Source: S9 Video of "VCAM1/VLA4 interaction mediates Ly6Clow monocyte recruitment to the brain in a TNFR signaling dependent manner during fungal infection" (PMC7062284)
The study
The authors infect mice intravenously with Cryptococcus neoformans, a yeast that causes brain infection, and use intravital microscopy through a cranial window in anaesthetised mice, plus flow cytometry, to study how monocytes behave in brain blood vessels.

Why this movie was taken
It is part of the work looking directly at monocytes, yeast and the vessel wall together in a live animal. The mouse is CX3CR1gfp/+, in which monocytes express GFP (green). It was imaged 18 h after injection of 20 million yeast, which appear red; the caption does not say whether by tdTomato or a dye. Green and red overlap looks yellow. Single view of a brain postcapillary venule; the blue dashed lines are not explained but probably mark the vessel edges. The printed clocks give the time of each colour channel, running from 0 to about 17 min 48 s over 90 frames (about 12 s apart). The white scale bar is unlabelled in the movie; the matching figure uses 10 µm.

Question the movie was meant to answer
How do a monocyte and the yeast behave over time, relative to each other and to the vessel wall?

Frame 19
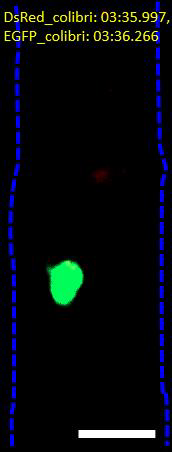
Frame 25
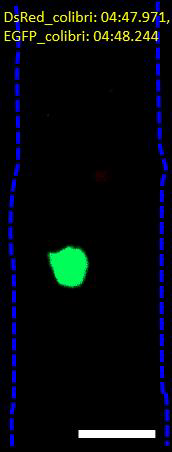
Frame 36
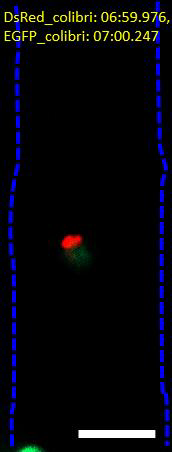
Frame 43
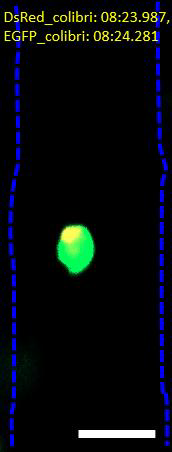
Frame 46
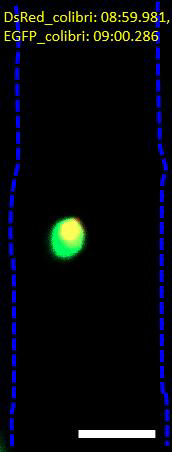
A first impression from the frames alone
Held yeast, monocyte arrest and braking of a second cell converge on one stretch of vessel. Seen: a separate yeast signal appears at nearly the same place at 3:36 and 4:48. The monocyte's fastest advance ends beside it at about 11:00–11:12, and the monocyte pauses there. The signal probably flashes again at 11:48, and the second monocyte brakes here. The dashed edges on both sides kink at about the same level. Inference: this may be an adhesive or disturbed-flow niche, such as a branch, junction or activated endothelium, that holds yeast and monocytes alike; or the monocyte may have stopped on sensing yeast. One vessel and hand-drawn edges make coincidence possible.

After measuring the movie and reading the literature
Yeast glint and monocyte pause: likely coincidence
A faint red spot flickers at one fixed place and a yeast-carrying monocyte slows beside it, but the second monocyte goes on creeping slowly as it leaves the spot while touching the first cell, so this one movie gives no good evidence of a specially sticky stretch of vessel.

What is missing comes first. To show a sticky or disturbed-flow site one needs a lumen dye, depth, an adhesion label and many cells. This movie has one vessel, two monocytes, one red spot and hand-drawn edges, so those tests cannot be run. No other opened movie can repeat it (0 of 5); only S10 shows labelled yeast, and it has no comparable fixed spot.

The red spot is real as a signal. It shows in frames 19 and 25, about one pixel apart, and is zero there in all other frames up to 53. A third flash in frame 60 is probable, but the carried yeast is smeared in that frame. Something red seems fixed there; whether it lies inside the vessel is unknown. Earlier live imaging reports that this yeast passes brain venules without tethering and stops in capillaries, and in S5 Fig the yeast seen in brain lies away from the monocyte-lined venule. An object out of focus is therefore my inference.

The first monocyte ends its fastest run beside the spot, nearly stops, then moves on. This counts for the reader's idea: it is the only near-stop in mid-track, and its edge comes within about 1-2 um of the spot. Against it, the cell has slow phases at three other levels, and a random level would lie within 15 pixels of one 29 to 59% of the time, depending on the cutoff. Stop-and-go crawling is known for these cells.

The second monocyte is the most useful test, though it is one event. Its first slowing, in frame 65, is 6 pixels from the spot and in contact with the first cell, so that frame cannot decide. In the next four frames it creeps from 23 to 46 pixels from the spot while staying 33 to 41 pixels from the first cell's centre, about one cell diameter. It later slows again about 100 pixels away from the spot. Its long slow phase therefore goes with the first cell, by obstruction or tethering, which is untested. It is not independent evidence about the wall.

The edge offset is about a 7% change in drawn width, and a lower edge step did not slow the second cell.

The paper prints three frames of this movie to show a crawling carrier, and none of these events. The signals are real; the convergence is most likely coincidence plus cell contact. I rate it low.

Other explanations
(a) Local adhesive patch holding yeast and cells, about 9%. For: cell 1's near-stop, cell 2's first slowing 6 px from the spot; VCAM1 is raised in infected brain. Against: 4 of 4 later slow frames of cell 2 track cell 1, not the spot; cell 1 leaves again; no adhesion label.
(b) Disturbed flow at a branch or widening, about 4%. For: both drawn edges shift. Against: about 7% width change, hand-drawn, no lumen dye, no visible branch; the lower edge step did not slow cell 2. S4 Fig shows one yeast near a vessel junction, one still image, no monocytes.
(c) Monocyte 1 stopped on sensing the yeast, about 7%. For: edge within 5-14 px of the spot during the pause. Against: no clear extension towards it was seen; cell 1 moved on; contact in depth is unknown.
(d) The spot itself may be a camera or codec artefact (about 10%, separate question). For: S10 has red specks recurring at the same pixels, such as (560,168). Against: those are about 3 px; this is 100-200 px with a soft edge.
(e) The spot may be yeast in an unlabelled neutrophil: untested; S7C shows about half of leukocyte-associated yeast is with neutrophils.

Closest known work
Nearest: PMC4969284 (opened; review by the same field): C. neoformans moves through brain postcapillary venules at blood speed without tethering and stops mechanically in capillaries. Same organism and method; differs in having no monocytes paused at a yeast site, and it makes a venule-wall yeast less expected. PMC8485030 (opened; review): patrolling monocytes alternate slow and fast steps and slow near damage or targets; covers the stop-and-go. PMC6734394 (opened): neutrophils and arrested yeast in brain vessels; other cell type. PMC7062284 (source, opened): VCAM1/VLA4 adhesion. PMC6008471 (listing only): leukocyte adhesion at venule expansions. Leukocytes slowing against adherent ones (secondary capture) is established knowledge; searches 26 and 31 returned no direct paper. Left as new: only the unproven conjunction in one vessel.

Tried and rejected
Duplicated frames: none. Other red flashes: none comparable. Flashes tracking dim carried red: not specific. Spot after cell 1 left: absent. An inscribed-circle position for cell 2 failed at frame 66 (it fell inside the merged shape) and was replaced by subtracting cell 1's outline. Green at the lower left corner from about frame 37 was considered as a second arrest site but is cut by the frame edge and was not used. S10 has one carried yeast plus small specks and pixel noise. S3 and S5 show adherent monocytes at many wall places, by eye only, without yeast label. Not run: whether moving monocytes in S5 slow at adherent ones.

